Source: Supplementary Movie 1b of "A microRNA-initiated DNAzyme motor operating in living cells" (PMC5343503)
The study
The authors attach DNAzyme strands, each held by a locking strand, and many substrate strands to 20 nm gold nanoparticles. The lock is designed to respond to a chosen microRNA (miR-10b). They test the system in solution and in cultured human cells.

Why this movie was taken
It is the no-target control for Movie 1a. There are no cells: nanoparticles (30 pM) in buffer lie between a slide and a coverglass. No target miRNA was added; the cofactor Mn2+ (0.5 mM) was. In this version of the design, Cy5 dyes stay attached to the particle, each paired with a quencher on a hairpin substrate; cutting the substrate is meant to free the quencher and let that Cy5 shine. White on black is Cy5 fluorescence (647 nm laser, 60x TIRF objective). The stated acquisition is 120 frames in 30 min, but the file holds only about 4 distinct images, so the time between them is unsure. No clock or scale bar is visible in the frames supplied.

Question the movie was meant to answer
Without the target miRNA, what Cy5 signal is seen from the nanoparticles, and does it change over time?

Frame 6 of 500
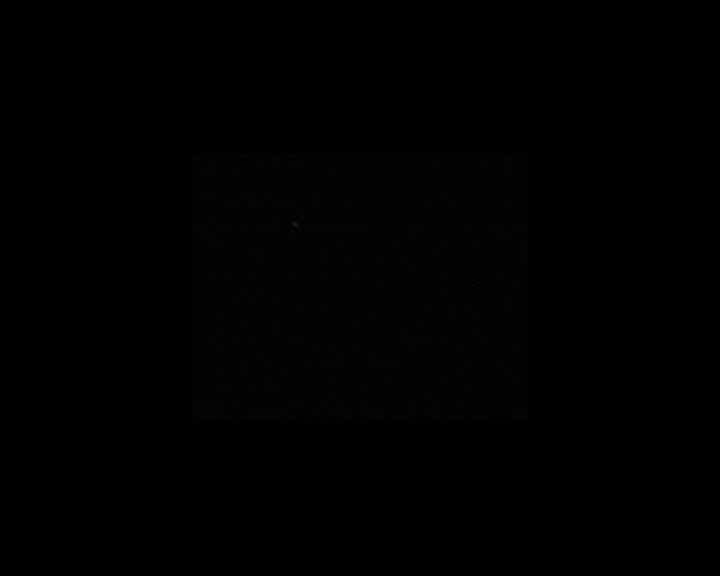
Each motor is a 20 nm gold nanoparticle carrying a few kinds of DNA: many hairpin substrates and DNAzyme strands, each DNAzyme held inactive by a locking strand. When miR-10b is present, it should pair with the lock and strip it away. The freed DNAzyme can then bind a neighbouring substrate, cut it with Mn2+ as cofactor, let go and move to the next one. In this version each cut should release a quencher while its Cy5 stays on the particle, so a working motor would brighten in place as cuts accumulate. Here Mn2+ is supplied but the microRNA is not, so the experiment asks whether the lock alone keeps the DNAzyme off its substrates.

At this first time point the particles are almost entirely dark, as expected if the DNAzymes are locked and the Cy5 is still quenched. The exception is one faint, diffuse patch of Cy5 signal. It may be a particle or small cluster with incomplete quenching, or one where a poorly locked DNAzyme has already cut some substrate; a single frame cannot separate these. Darkness alone does not prove locking, because intact quenched particles and an absence of particles look the same, and heavy compression could hide weak spots.

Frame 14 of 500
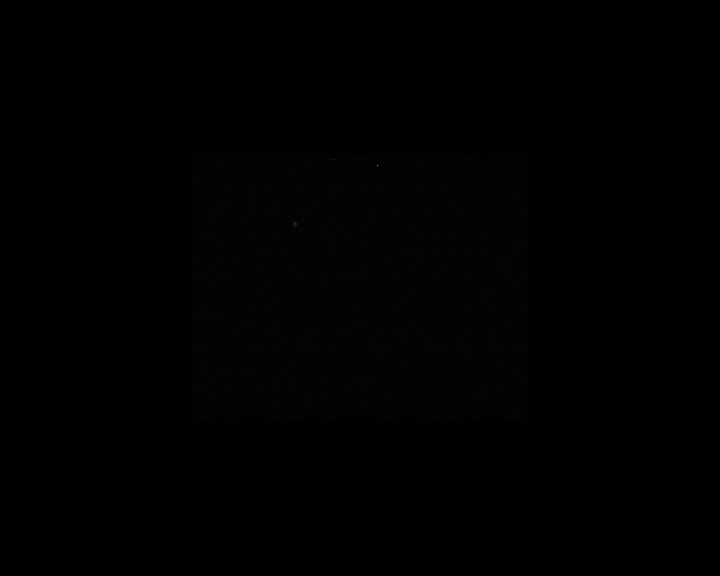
The locked motors show no sign of starting up over this interval: no further particle becomes visible, and the one faint Cy5 spot stays in place at about the same brightness. Its change from an elongated to a more compact patch is within what noise and compression can produce, so it is not evidence of cutting.

The persistence does say something about the source. A DNA-coated 20 nm particle free in buffer should diffuse micrometres within a second, so a signal that returns at the same position probably comes from something stuck to the glass, within the thin layer that TIRF excites. It could be an adsorbed particle or cluster with some unquenched Cy5, or a fluorescent contaminant.

If a leaky DNAzyme were steadily cutting there, the spot should gain signal as quenchers leave. No clear gain appears, which favours Cy5 that was already unquenched, but the unknown interval and possible photobleaching leave slow leakage open.

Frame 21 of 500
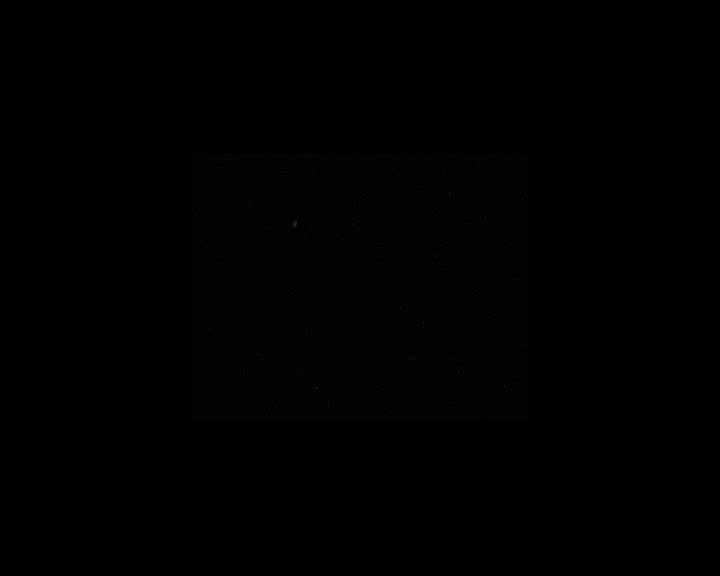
The motors remain silent: no new Cy5 spot appears, and the one faint source stays in place at about the same brightness. Its signal is roughly a fifth higher than before, but swings of that size, up and down, are what it shows from one image to the next, and its altered outline is no more than noise and compression would give. A third image of the same spot strengthens the case for something fixed to the glass, and still shows no steady build-up of signal that would point to repeated cutting there.

This is compatible with locks that stay paired with their DNAzymes when no microRNA is there to displace them, but it does not yet test them. Only about five images, probably around a minute, separate this frame from the first. In Movie 1a, where miR-10b was added, the field is also almost dark at this point in the file, so either motors need longer to expose enough Cy5 or the heavy early compression hides them. The test also has a floor: a lock that opened briefly might allow only a few cuts, and a few uncovered Cy5 dyes, possibly dimmed by the nearby gold, could stay below what can be seen here. The one visible source gives no sign of sustained walking; the unseen particles cannot yet be judged.

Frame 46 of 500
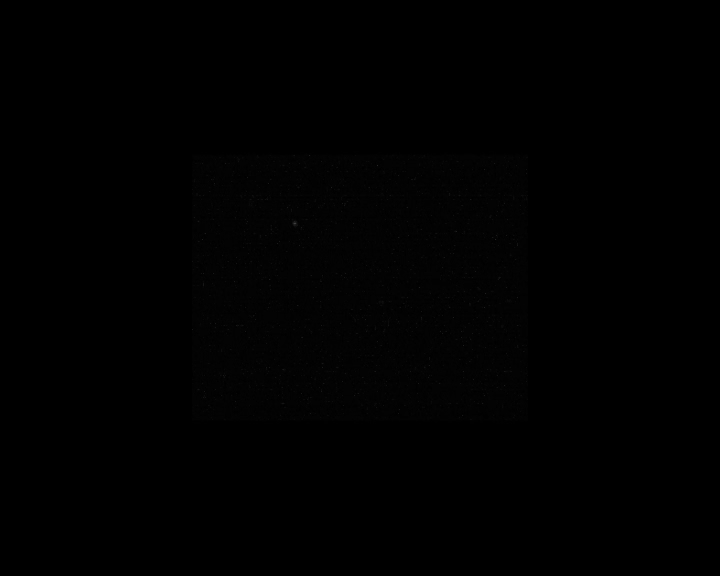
The locked motors still give no convincing sign of starting. The one clear Cy5 source remains where it was, now with a tighter centre whose peak is brighter, but its total signal is the same as at the previous time point, after dipping by nearly half in between. The light has been drawn into a sharper spot as the video encoding restores fine detail; the source has not gained uncovered Cy5, so the change gives no evidence of quenchers being cut away. The dip and recovery could be blinking Cy5 or a particle shifting within the thin TIRF layer, though coarse encoding may add to it.

The dim specks across the field are mostly one pixel wide, much narrower than the source, and few reappear in neighbouring images. That makes them camera noise, not locked particles with residual emission. A second, broader patch near the clear source is more credible. It comes and goes over this interval and is faint here, about a seventh as bright as the first. It may be another adsorbed particle or cluster with a little unquenched Cy5.

The field is now sharp enough for its emptiness to carry some weight. In Movie 1a, with miR-10b, about 30 Cy5 spots are already visible at this stage, roughly 12 in an equal image area, against one clear spot here. This supports the lock holding most DNAzymes inactive, provided similar numbers of particles reached the glass and the two movies share display settings.

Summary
Each motor is a 20 nm gold particle carrying hairpin substrates and DNAzymes held inactive by locking strands. By design, miR-10b strips the lock away; the freed DNAzyme then cuts neighbouring substrates with Mn2+ as cofactor. Each cut should release a quencher while its Cy5 stays on the particle, so a working motor brightens in place. Here Mn2+ was present without the microRNA.

The motors gave no convincing sign of starting. At frames 6, 14, 21 and 46 one clear Cy5 source stays in place; its total signal fluctuates without a net gain from 21 to 46, and only its centre sharpens as the encoding improves. Frame 46's specks are mostly one-pixel noise. In the rest of the file that source fades irregularly and is gone by about frame 327, when a weaker spot appears right beside it for some ten images. A second faint source nearby brightens from about frame 306, peaks near 370 to 400 and weakens again. The file holds about 156 distinct, non-repeating images, a new one every 3.2 frames, not four. At 11 to 15 s per image, frames 6 to 46 span only about 2.5 to 3 min, but the exact interval is not certain.

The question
Largely answered at the level of the field. Without miR-10b, zero to three Cy5 spots are visible in any image, and no widespread brightening develops. With the target, in Movie 1a, the same detection finds about 30 spots by frame 47 and about 110 at the end (roughly 42 in an equal image area), and the mean signal of the spots tracked there rises several-fold. Active motors would therefore have been seen, which supports the locks holding. Until about frame 30 both movies are nearly dark, so those early frames do not discriminate.

The little signal present does change: the first source is lost and the second rises and falls. Neither makes the sustained climb typical of spots in Movie 1a. The comparison assumes similar particle numbers on the glass, magnification and display scaling; darkness alone cannot distinguish quenched particles from absent ones.

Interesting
First, one source shines from the start without target. It could be an adsorbed particle or cluster with incomplete quenching, a motor with a missing lock, or a contaminant. Its fading argues against continuing net cutting and fits Cy5 that was already exposed and then bleached. I am confident of the fading, but not of the cause. Imaging gold scattering alongside Cy5 would identify particles.

Second, as this source vanishes, the weaker spot appears less than two spot-widths away. A particle may have let go and re-adhered, or one may have left as another arrived. My confidence in either is low; faster imaging with gold scattering would separate them.

Third, the second source brightens late. Slow leakage through a lock that opens briefly could do this, but the signal flickers and falls back, so Cy5 blinking or a tethered particle moving in the TIRF layer is at least as likely. Cyanine dyes do enter reversible dark states [PMC9916991]. Uncompressed traces with and without Mn2+, or with an uncleavable substrate, would show whether such rises need cutting.

